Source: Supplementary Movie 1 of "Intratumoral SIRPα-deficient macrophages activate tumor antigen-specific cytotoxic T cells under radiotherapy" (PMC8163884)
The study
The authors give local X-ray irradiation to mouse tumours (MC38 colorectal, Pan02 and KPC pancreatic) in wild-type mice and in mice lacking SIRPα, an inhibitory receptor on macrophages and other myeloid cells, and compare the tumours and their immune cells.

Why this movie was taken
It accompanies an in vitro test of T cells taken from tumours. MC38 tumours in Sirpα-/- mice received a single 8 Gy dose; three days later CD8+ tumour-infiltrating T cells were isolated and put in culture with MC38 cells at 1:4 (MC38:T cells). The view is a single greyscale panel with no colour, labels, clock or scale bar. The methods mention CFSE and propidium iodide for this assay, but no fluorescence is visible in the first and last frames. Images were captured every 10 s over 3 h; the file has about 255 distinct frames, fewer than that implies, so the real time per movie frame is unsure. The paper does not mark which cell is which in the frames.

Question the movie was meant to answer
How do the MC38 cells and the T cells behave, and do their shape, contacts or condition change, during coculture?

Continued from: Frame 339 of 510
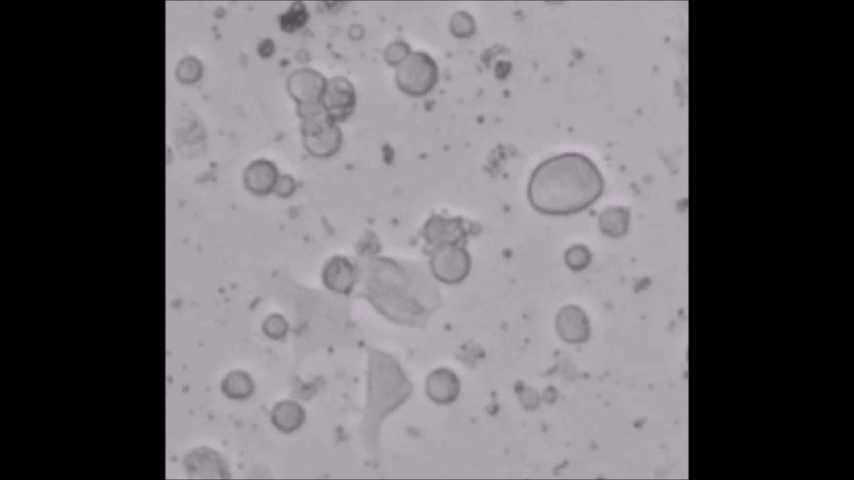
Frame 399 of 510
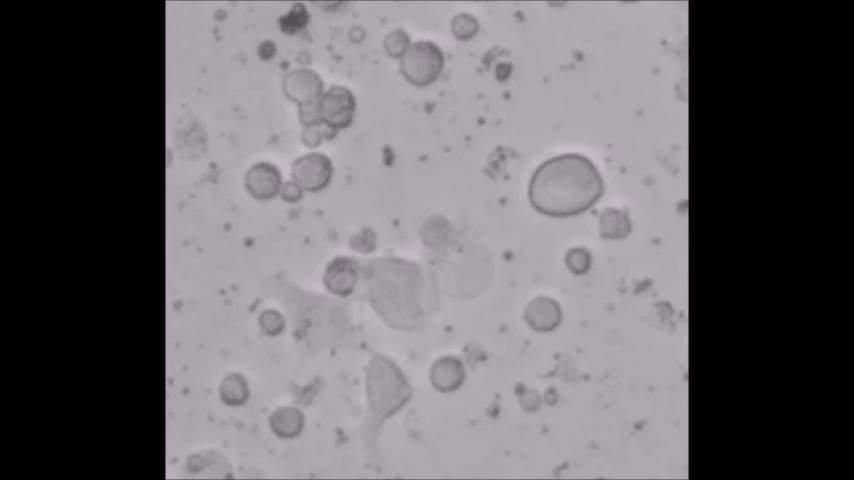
The central presumed MC38 cell ruptures, the clearest death in the movie so far. It keeps its sharp, lobed outline until late in the interval, then loses contrast in both lobes within about 12 movie frames, leaving a wide, very pale balloon beside a compact, grainy remnant, probably the nucleus. Membrane failure lets water in and dense cytoplasm out, which would erase the refractive contrast; neighbours stay crisp, arguing against defocus. Long blebbing followed by sudden lysis suggests apoptosis ending in secondary necrosis, expected when no phagocyte clears the cell and also seen in other targets hit by CD8+ T cells [PMC9043813]. A delayed T-cell hit remains only possible.

The lower-left corner cell ends as a similar pale shell with an off-centre dense body, so I was wrong to weaken lysis there.

From the collapsed upper cell, the lowest sphere separates and reaches a neighbouring pair of small cells. It keeps its dark rim while the lobes it leaves stay packed, so a departing T cell, probably the former partner, fits better than a fragment. The elongated cell loses its creases and broadens, its textured partner still attached, without clear rupture. The large cell stays intact.

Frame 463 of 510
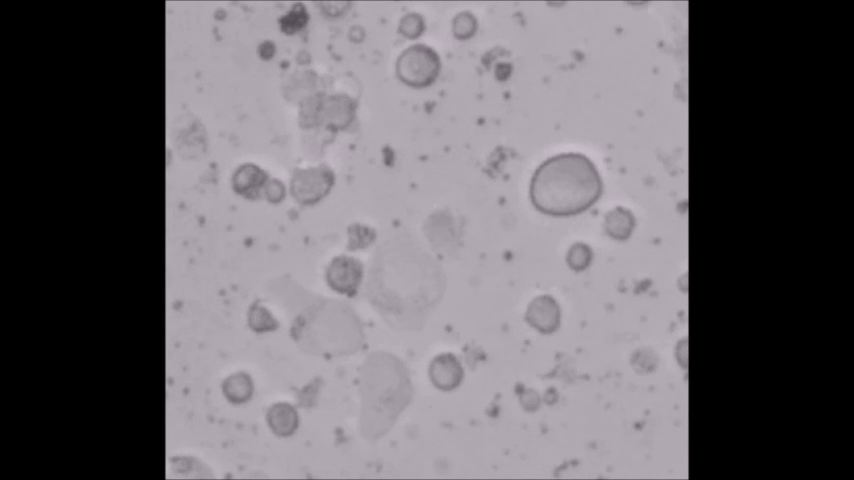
Membrane failure now spreads through the presumed MC38 cells. The elongated cell goes first: pale bulges appear at both ends, and within about 20 movie frames its body rounds into a faint balloon. The lowest spread cell then draws in its tail and fades to a smooth ghost. A very flat spread cell to the left of the elongated one changes at about the same time, its grainy body giving way to a smooth, rounded, pale disc. None of these blebs for long beforehand as the central cell did, so swelling lysis, perhaps through perforin or gasdermin pores, fits better than slow apoptosis; light or culture stress remains possible.

The collapsed upper cell's remaining lobes lose contrast almost together late on, suggesting that they belong to one dying cell and rupture as secondary necrosis. The sphere that left them keeps its dark edge and becomes irregular, which strengthens the departing T-cell reading, while its neighbour, once the upper cell's round flank partner, extends and withdraws frilly lobes.

The textured partner outlasts the elongated cell it touched, as a T cell surviving its own cytotoxic attack would, though contact alone cannot prove it killed. The large cell stays intact, so lysis is still selective.

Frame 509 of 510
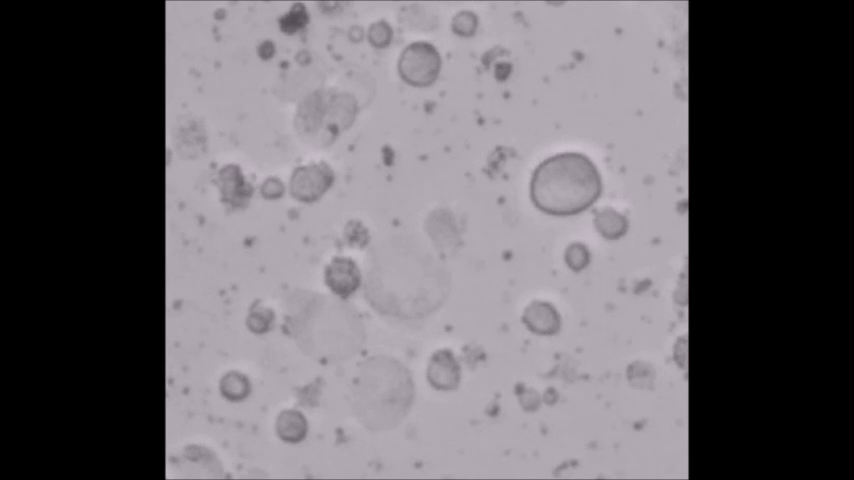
The ruptured presumed MC38 cells are now swelling passively. The lowest cell loses its remaining taper and becomes a round, paler ghost, while the elongated cell's ghost broadens and fades. Once membranes leak and the cortex no longer holds a shape, water entry and loss of cytoplasm would do this. The collapsed upper cell's lobes pack into a rounded, grainy mass flanked by fading pale balloons, supporting terminal breakdown of one cell.

Some small cells are changing too. The frilly neighbour of the departed sphere, once the upper cell's round flank partner, becomes steadily knobblier and ends as an irregular, granular cluster; this looks like blebbing, so that T-cell-like cell may itself be dying. The sphere keeps a compact, dark-edged body with only a few small knobs, as a surviving T cell would. The elongated cell's textured partner also roughens late, from activation or stress. Other T-cell-like cells mostly stay in place.

By the end, four spread cells have lysed and the flat fifth has probably followed, while the large cell stays smooth and intact with a partner pressed close. T-cell killing is plausible, but contact alone cannot exclude other causes of death.

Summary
CD8+ T cells find targets by crawling over them and sampling peptide–MHC class I; recognition can trigger granule release and target death. Here, T-cell-like cells crawl and exchange partners early, then round up and slow more than tenfold by about frame 170, while the presumed MC38 cells remain mostly intact. The central cell retracts by frame 15, starts blebbing at about 164 and becomes lobed by 219. A round cell of uncertain identity at the field's edge fades to a ghost at about 97–103, between two T-cell-like cells. The upper spread cell, with partners on its flank from early on, collapses at about 264–275. The central cell ruptures at about 387–399. Between 399 and 463 the elongated and lowest cells swell into pale ghosts and the upper cell's remnants lose contrast. By 509 four spread cells have lysed, and a very flat fifth, left of the elongated cell, also looks like a rounded ghost. The large, presumably MC38, cell remains intact. Playback is uneven: up to about frame 210 every frame is a new image, afterwards each image is shown twice. If the roughly 360 distinct images span 3 h evenly, each is about 30 s, putting first blebbing near 80 minutes, the upper cell's collapse near 2 h and the central rupture near 2.5 h; this is uncertain.

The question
The movie answers this partly. It clearly shows shape, contact and condition changing: motile, irregular small cells (frame 1) become mostly round and nearly still (151, 275), contacts are mainly brief early with a few long-lasting ones, and spread tumour-like cells bleb or collapse (167, 275) and then become ghosts (399–509). The delay after contact, and the upper cell's long contact before collapse, fit T-cell killing; in other tumour cells, several brief sublethal hits can add up to death [PMC8410835], so the central cell's earlier contacts could matter. The movie does not prove it: identities rest on shape, no death-dye signal is visible, the central cell had no attached T-cell-like cell when blebbing began, and no tumour-only or wild-type T-cell control is shown; the paper's two other movies are also T-cell cocultures. It therefore cannot reveal any effect of SIRPα loss.

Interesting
First, targets die in two ways: the central and upper cells bleb long before rupture, whereas the elongated and lowest cells swell with little blebbing. This could mean apoptosis with secondary necrosis versus perforin- or gasdermin-driven lysis; CD8+ T cells cause both secondary and primary necrosis in other targets [PMC9043813]. I am confident of the shapes, less so of the mechanism; caspase-3 and propidium iodide imaging, with perforin- or gasdermin-deficient cells, would test it.

Second, T-cell-like cells lose polarity and motion broadly, even away from targets and mostly before the first spread cell blebs, and late deaths cluster in time. One long-term partner of the upper cell ends up blebbing itself. Shared stress, such as light or medium conditions, could contribute alongside activation. My confidence in the rounding is high, in its cause low; image each population alone, at varied light doses.

Third, the large cell sheds its lobes and survives as a smooth, rounded cell despite a close partner. It might lack recognisable antigen, resist killing or not be MC38. I am sure it stays intact, not why; label the tumour cells and measure MHC class I and T-cell calcium.

